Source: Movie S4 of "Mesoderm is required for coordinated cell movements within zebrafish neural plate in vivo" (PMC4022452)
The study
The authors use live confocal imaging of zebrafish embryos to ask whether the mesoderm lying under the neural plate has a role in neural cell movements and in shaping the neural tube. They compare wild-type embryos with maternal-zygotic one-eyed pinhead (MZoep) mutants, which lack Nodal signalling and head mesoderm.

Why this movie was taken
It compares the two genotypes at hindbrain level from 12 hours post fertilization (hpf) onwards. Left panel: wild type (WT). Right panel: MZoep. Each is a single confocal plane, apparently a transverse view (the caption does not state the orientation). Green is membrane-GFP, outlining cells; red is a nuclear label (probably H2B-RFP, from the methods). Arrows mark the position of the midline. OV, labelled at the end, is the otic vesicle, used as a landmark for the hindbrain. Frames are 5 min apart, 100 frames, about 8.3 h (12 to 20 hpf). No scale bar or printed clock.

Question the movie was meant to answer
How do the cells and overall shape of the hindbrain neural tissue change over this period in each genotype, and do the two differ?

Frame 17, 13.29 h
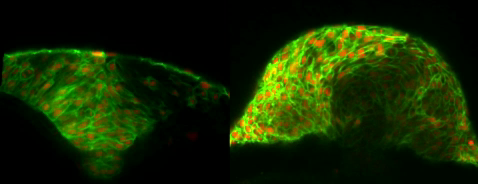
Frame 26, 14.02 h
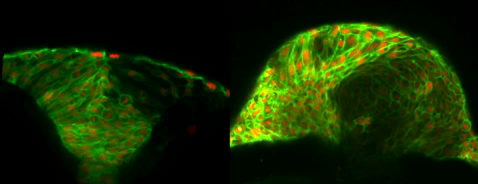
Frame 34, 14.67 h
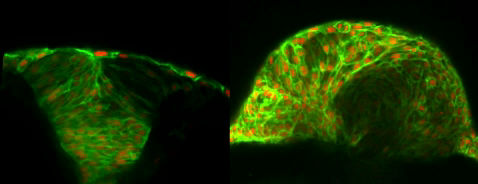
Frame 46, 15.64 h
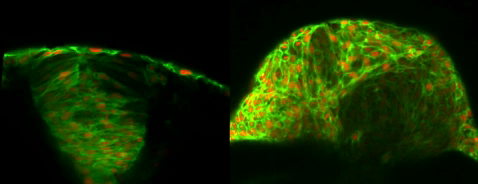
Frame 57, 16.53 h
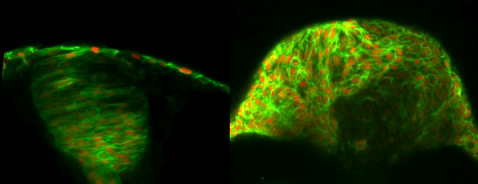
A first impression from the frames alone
A small, strongly labelled cell cluster stays at the deep midline for about 6 h and becomes the tip of the ventral wedge. Frames: from about 13.1 h a few bright nuclei with membrane sit at the deep edge of the core. An apparently identical cluster is visible in most sheets until about 19.0 h. It sinks by several nuclear diameters with the core, stays near the marked midline while crest cells stream across it, and ends at the lowest point of the wedge. Knowledge: MZoep embryos lack head mesoderm and normal ventral midline tissue, so no axial cord is expected here. Inference: it may be residual axial or floor-plate-like cells, a few yolk-layer nuclei, a dying clump, or simply bright clonal neural cells. If the cells are attached to the core or yolk, the cluster could be a fixed point around which the core sinks. The earlier notes do not mention it.

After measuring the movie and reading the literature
Bright deep cells sink with surrounding mutant tissue
In one mutant zebrafish embryo a small, changing group of bright cells sits deep near the midline for about six hours and sinks together with the tissue around it; what the cells are, and where all of them came from, was not tested.

What was not tested comes first. No fate, death or adhesion marker, z-stack or ablation is available, so the identity of these cells and any mechanical role remain open. Everything here is one spot in one plane of one MZoep embryo.

What is seen. A bright group of 1-2 nuclei, once 3, with bright membrane lies deep near the midline; at least one nucleus was found in 40 of 40 sampled frames from 16 to 94. It is not an unchanging cluster: nuclei fade and others brighten at frames 28-39, and more arrive after frame 79. For most of the movie it is inside the core, with dim cell outlines beneath until about frame 80, and it nears the lowest visible tissue only from about frame 84, where the picture is cropped.

Movement. Its downward displacement was within 5 px of adjacent patches in 10 of 11 comparisons; the exception is the tissue below in frames 20-30, 2 px against 11. This argues against a held point. It does not exclude a leading role, since the cluster moved as far as or farther than neighbours in 9 of 11. Green signal at the later wedge site exceeded yolk by frame 36, while the cluster was still well above, though scatter may contribute.

Origin. Of 4 early nuclei read by eye, 2 move right from beside the strongly labelled left mass; 2 first appear already in the core. Red matches same-depth left nuclei within about 11% in 4 of 8 frames; in 4 the cluster is brighter, and its green is lower in 7 of 8. Nuclear width is within the left-half range. I favour strongly labelled neural cells moving with weakly labelled tissue (65%), with left-half origin for all of them only 45%. Unequal mRNA inheritance is inference; Methods describe one-cell injection for ubiquitous expression.

Repetition. 0 of 3 other movies. S3 has a sinking nucleus at the yolk face, earlier and not equivalent. Fig. 8B at 20 hpf shows no wedge.

Literature. The source reports erratic, contralateral-crossing MZoep cells but not this group. PMC7250581 reports midline crossing in MZoep gastrulae. PMC2214732 reports deep N-cadherin-rich clusters in fixed MZoep heads, a lead only.

Verdict: a real spot, probably ordinary and made conspicuous by label contrast. Residual axial cells (14%) and debris (6%) remain possible.

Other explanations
1. Residual axial or floor-plate-like cells: about 14%. For: near the midline; 2 of 4 early nuclei have no seen origin; in 4 of 8 frames brighter than left nuclei. Against: at least one nucleus comes in from beside the left mass; inside tissue; genotype makes axial tissue unlikely. Untested: no marker.
2. Anchor or active leader of the wedge: about 6%. Against a held point: the cluster is not stationary and moves within 5 px of neighbours in 10 of 11 comparisons. Green at the wedge site (x350-385, y170-176) was 9, 14 and 17 at frames 1, 20 and 36, while left yolk was 7, 10, 10 and right yolk 6, 7, 7; by frame 36 (14.8 h) tissue signal is above yolk there, with cluster nuclei at y about 130-141. Early excess is small, and scatter may contribute. Not against a leader: the cluster sank as far as or farther than neighbours in 9 of 11 comparisons. Ablation is needed.
3. Dying clump: about 6%. For: ragged bright membrane at frames 63-67. Against: normal nuclear width in frames 20-73; nuclei still distinct at 84-91. Untested: no death marker.
4. Yolk-layer nuclei: about 4%. Against: membrane outlines, neural-size nuclei, tissue beneath. More plausible for the S3 nucleus and for unshaded nuclei under the plate in Fig. 8B.
5. Only a succession of different bright cells: about 5% as the whole story; partly seen.

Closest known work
Nearest: PMC4022452 (source, opened). Same: MZoep hindbrain cells move erratically and cross to the other side. Differs: does not single out a deep group.
PMC7250581 (opened, passages): MZoep gastrula cells swirl and cross the dorsal midline. Earlier stage, no deep cluster.
PMC2214732 (opened, passages and one section): at the six-somite stage in MZoep, N-cadherin is reduced except in clusters of cells in deeper (ventral) regions. Same genotype, similar depth; differs: fixed antibody stain in the head, not a label carried from injected mRNA. A lead, not a match; its Fig. 5 was not viewed.
PMC12509490 (opened, passages): superficial neural-plate contractions; no MZoep match in passages returned.
Seven searches found no paper on such a cluster from titles and openings.
What is left as new: only the description of one changing bright group that sinks with the core in one embryo.

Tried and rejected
Red-peak tracking as proof of single-cell identity: rejected, swapped nuclei about frames 43-46. Tissue edge at thresholds 10 and 15: rejected, ran to the picture bottom. Nuclear width at frames 77 and 84 (9.2, 11.6 px): merged nuclei. Patch below cluster, frames 60-82: left the picture. Correlations of above and right patches 0.72-0.85, so co-movement is approximate. Duplicated frames: none, smallest frame difference 2.8. My first draft's claim that the cluster as a whole came from the left half: narrowed, since only 2 of 4 early nuclei were seen moving in from that side. My draft's four cluster-versus-right comparisons: replaced by all 11. Not run, no calls left: an independent count of other bright nuclei in the dim core, and viewing Fig. 2.

